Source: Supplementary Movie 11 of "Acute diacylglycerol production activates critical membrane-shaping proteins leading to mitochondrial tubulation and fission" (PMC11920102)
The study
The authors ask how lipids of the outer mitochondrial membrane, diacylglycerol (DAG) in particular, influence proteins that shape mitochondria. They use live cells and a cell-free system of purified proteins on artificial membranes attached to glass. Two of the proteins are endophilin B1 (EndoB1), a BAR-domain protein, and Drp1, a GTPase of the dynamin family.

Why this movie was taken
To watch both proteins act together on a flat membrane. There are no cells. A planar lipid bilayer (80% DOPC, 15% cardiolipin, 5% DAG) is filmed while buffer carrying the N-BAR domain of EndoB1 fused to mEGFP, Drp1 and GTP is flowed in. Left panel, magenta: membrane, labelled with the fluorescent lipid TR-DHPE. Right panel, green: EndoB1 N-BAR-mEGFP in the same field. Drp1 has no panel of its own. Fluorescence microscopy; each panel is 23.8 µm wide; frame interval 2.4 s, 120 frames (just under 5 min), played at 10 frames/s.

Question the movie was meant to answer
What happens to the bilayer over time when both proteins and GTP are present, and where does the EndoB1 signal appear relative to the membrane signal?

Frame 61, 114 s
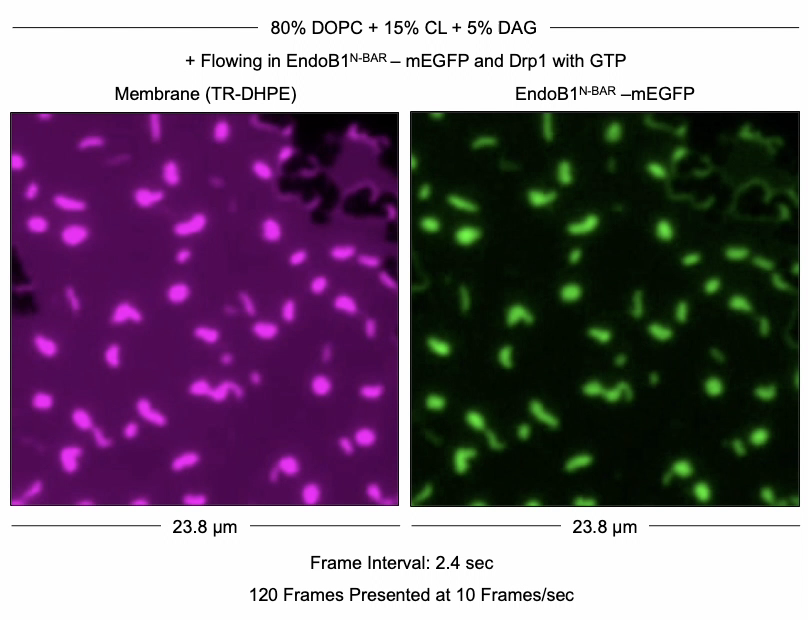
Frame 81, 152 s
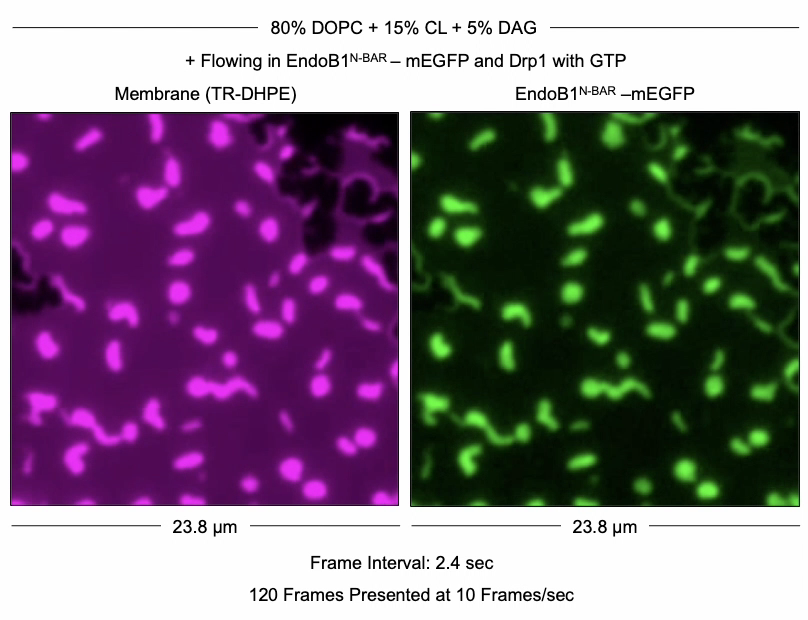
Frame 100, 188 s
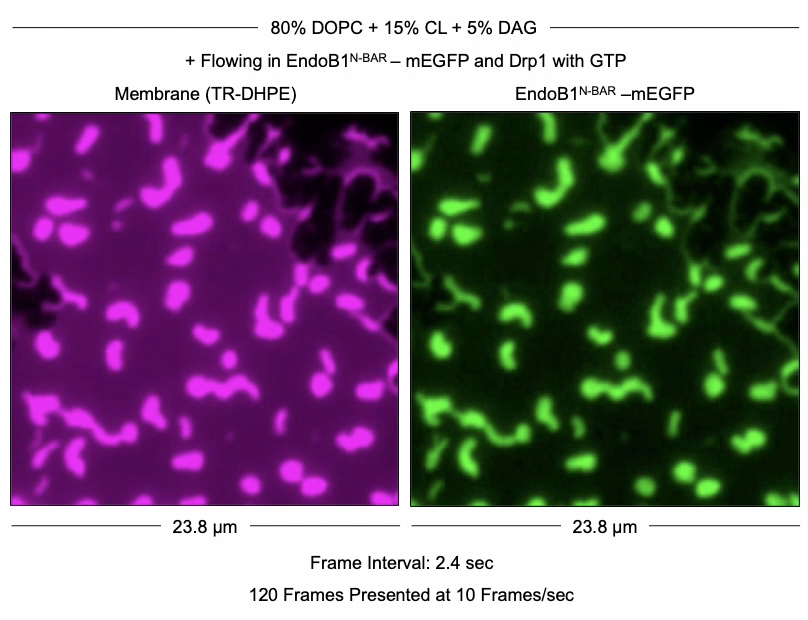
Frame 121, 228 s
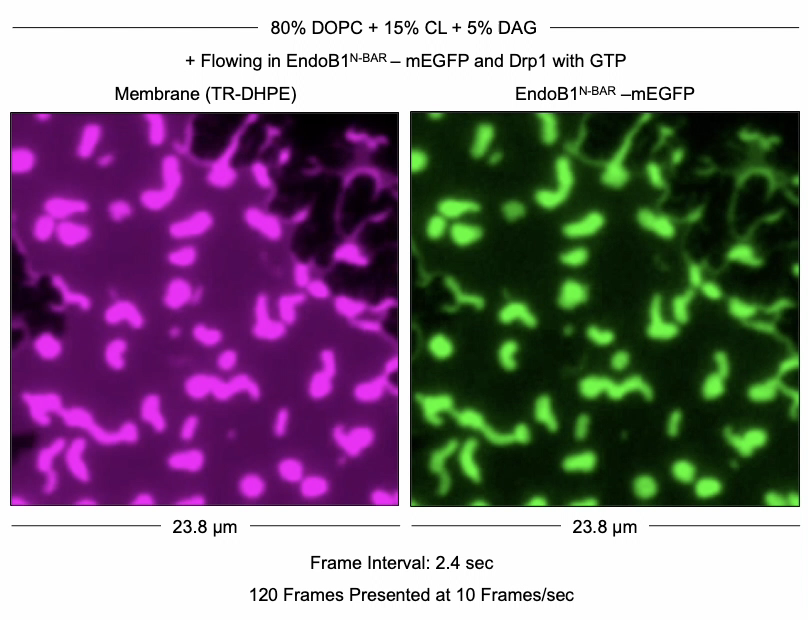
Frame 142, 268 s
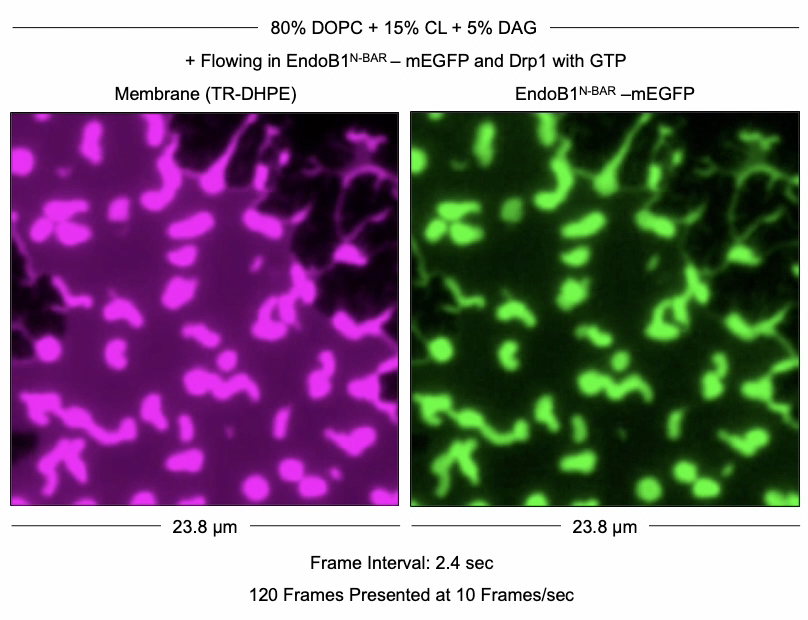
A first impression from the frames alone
Mature EndoB1-coated rods lie flank to flank without merging, then join at their ends. In all three pairs the rods lie roughly parallel, well under 1-2 µm apart, for tens of seconds to well over 100 s. They keep a dark cleft along their flanks in the EndoB1 channel. When they join (about 261-286 s), contact appears at an end: the left end of the stacked pair, the tips of the L cluster (leaving a small enclosed dark hole), and the apex of the V. An earlier side-by-side pair did become one by about 72 s, when coats were dimmer. I infer that a dense N-BAR coat, with or without Drp1, may make flanks resist fusion while less covered or more strained ends can fuse. No note separates end joining from flank joining. Three cases are few, and rods that meet at an angle touch ends first by geometry alone.

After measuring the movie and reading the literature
Rods join near ends; side contact goes untested
Three groups of protein-coated membrane rods first join at or near an end, but their sides had hardly come into contact by then and the gaps between them close afterwards, so the movie does not show that rod sides resist joining.

What cannot be settled comes first. The claim that rod sides resist fusion needs many side-to-side contacts between densely coated rods, a test of lipid continuity at the joint, and a comparison of coat densities. This movie offers at most two flank-to-flank pair-frames, one of which led to a join, and the other two tests cannot be run on these files.

The bright rods are bundles: the paper reports that EndoB1 draws thin tubules from the bilayer, which coil, bind their neighbours and coalesce. In 3 of 3 named groups a dark cleft persists and the first continuity appears at or near an end. The details differ from the description. The upper-left pair is bridged by a third rod, one contact being an end against a flank. The L's tip meets its neighbour's shoulder. The tip in the V meets the other rod just below its tip. Joining dates depend on the grey level: frame 115 to 142 in the trio.

The timing also needs correcting. The file holds about 50 source images, not 120, and Supplementary Fig. 11d at 75 and 100 s matches frames 94 and 125. The movie lasts about two minutes, so the stated dwell times are about 2.4-fold too long.

When the ends meet, the flanks away from the joint are still separated by 0.4-1.4 µm, depending on group and grey level. Nearer the joint in the trio the gap is 0.26 µm at the lowest level, close to the blur limit. The gaps then go on narrowing or closing, which is not what resistance predicts, although widening blur can contribute.

Over the whole field, 10/10, 10/11, 7/7 and 5/5 persistent rod joins involve an end at four grey levels, against 77-79% expected from the perimeter alone (p 0.09-0.30). One pair of dim strands closes side to side. In movie 9, without Drp1, the counts are 18/18, 11/13 and 6/8 against 69-71%; the first is a significant excess (about 0.002) and speaks against pure geometry, but two other levels do not repeat it. Movie 9 flanks also join when sampled: 0 in 3, 2 in 6 and 2 in 9 pair-frames. Mature rods in movies 10 and 12 hardly move or join.

I judge geometry plus growth the best explanation (about 80%); that is inference. Fig. 7f already shows coalescence, and Supplementary Figs 10 and 11 add nothing on contact geometry. Only the count of first-contact positions is additional. Membrane fusion and any effect of Drp1 or of coat density remain untested.

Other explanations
1. Dense coat makes flanks resist fusion while ends fuse (the reader; about 4%). For: late clefts in 3 of 3 groups; end-biased first contact. Against: almost no flank exposure; gaps narrow after end contact; flank-flank joins occur when sampled (movie 11: 1 in 2 pair-frames; movie 9: 0 in 3, 2 in 6, 2 in 9). The movie 11 event has dim coats and does not test dense ones.
2. Tips are more adhesive or mobile, with no flank resistance (about 6%). For: movie 9 lowest level, 18/18. Against: not reproduced at two other levels; no significant excess in movie 11.
3. Optical merging alone (about 7%; a contributor more often). For: the A join date moves by 27 file frames with level; the B foot joins at one level and not at others. Against: tips visibly approach in B and C.
4. Lateral repulsion through the bilayer (about 3%). For: rods remain apart for a time. Against: flank gaps narrow throughout.
Out-of-plane overlap cannot be excluded without z data; it predicts no end preference by itself.

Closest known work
PMC11920102 (source, opened) is nearest: same experiment, reports coalescence and bundling of neighbouring tubules; it does not score contact geometry. What is left as new is only a descriptive count of where rods first touch.
PMC11799418 (endophilin B1 cryo-EM, opened by keyword passages): coat assembly and side-to-side dimers; passages read say nothing on tubule-tubule joining.
Not opened, listing only: PMC5663480 (endophilin inhibits dynamin fission), PMC4614383 (BIN1 coat on a tube), PMC4750063 (simulated tubulation). Six searches gave no title or opening on end versus flank joining; that is a limited search.

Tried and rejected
My earlier wording that flanks never meet and stay half a micrometre apart was rejected: near the A joint the gap is 0.26 µm at level 120. Drift was rejected as a cause. The first census was replaced because it counted some pairs twice. (268,367), counted as a join at level 120, still shows a neck. The mirrored-tail test was rejected for A left-bottom because its line runs into another rod. Single-threshold join dates were rejected. Printed times were replaced by 2.4 s per 3 file frames. The reader's early side-by-side pair was looked at but not tracked well enough to count.

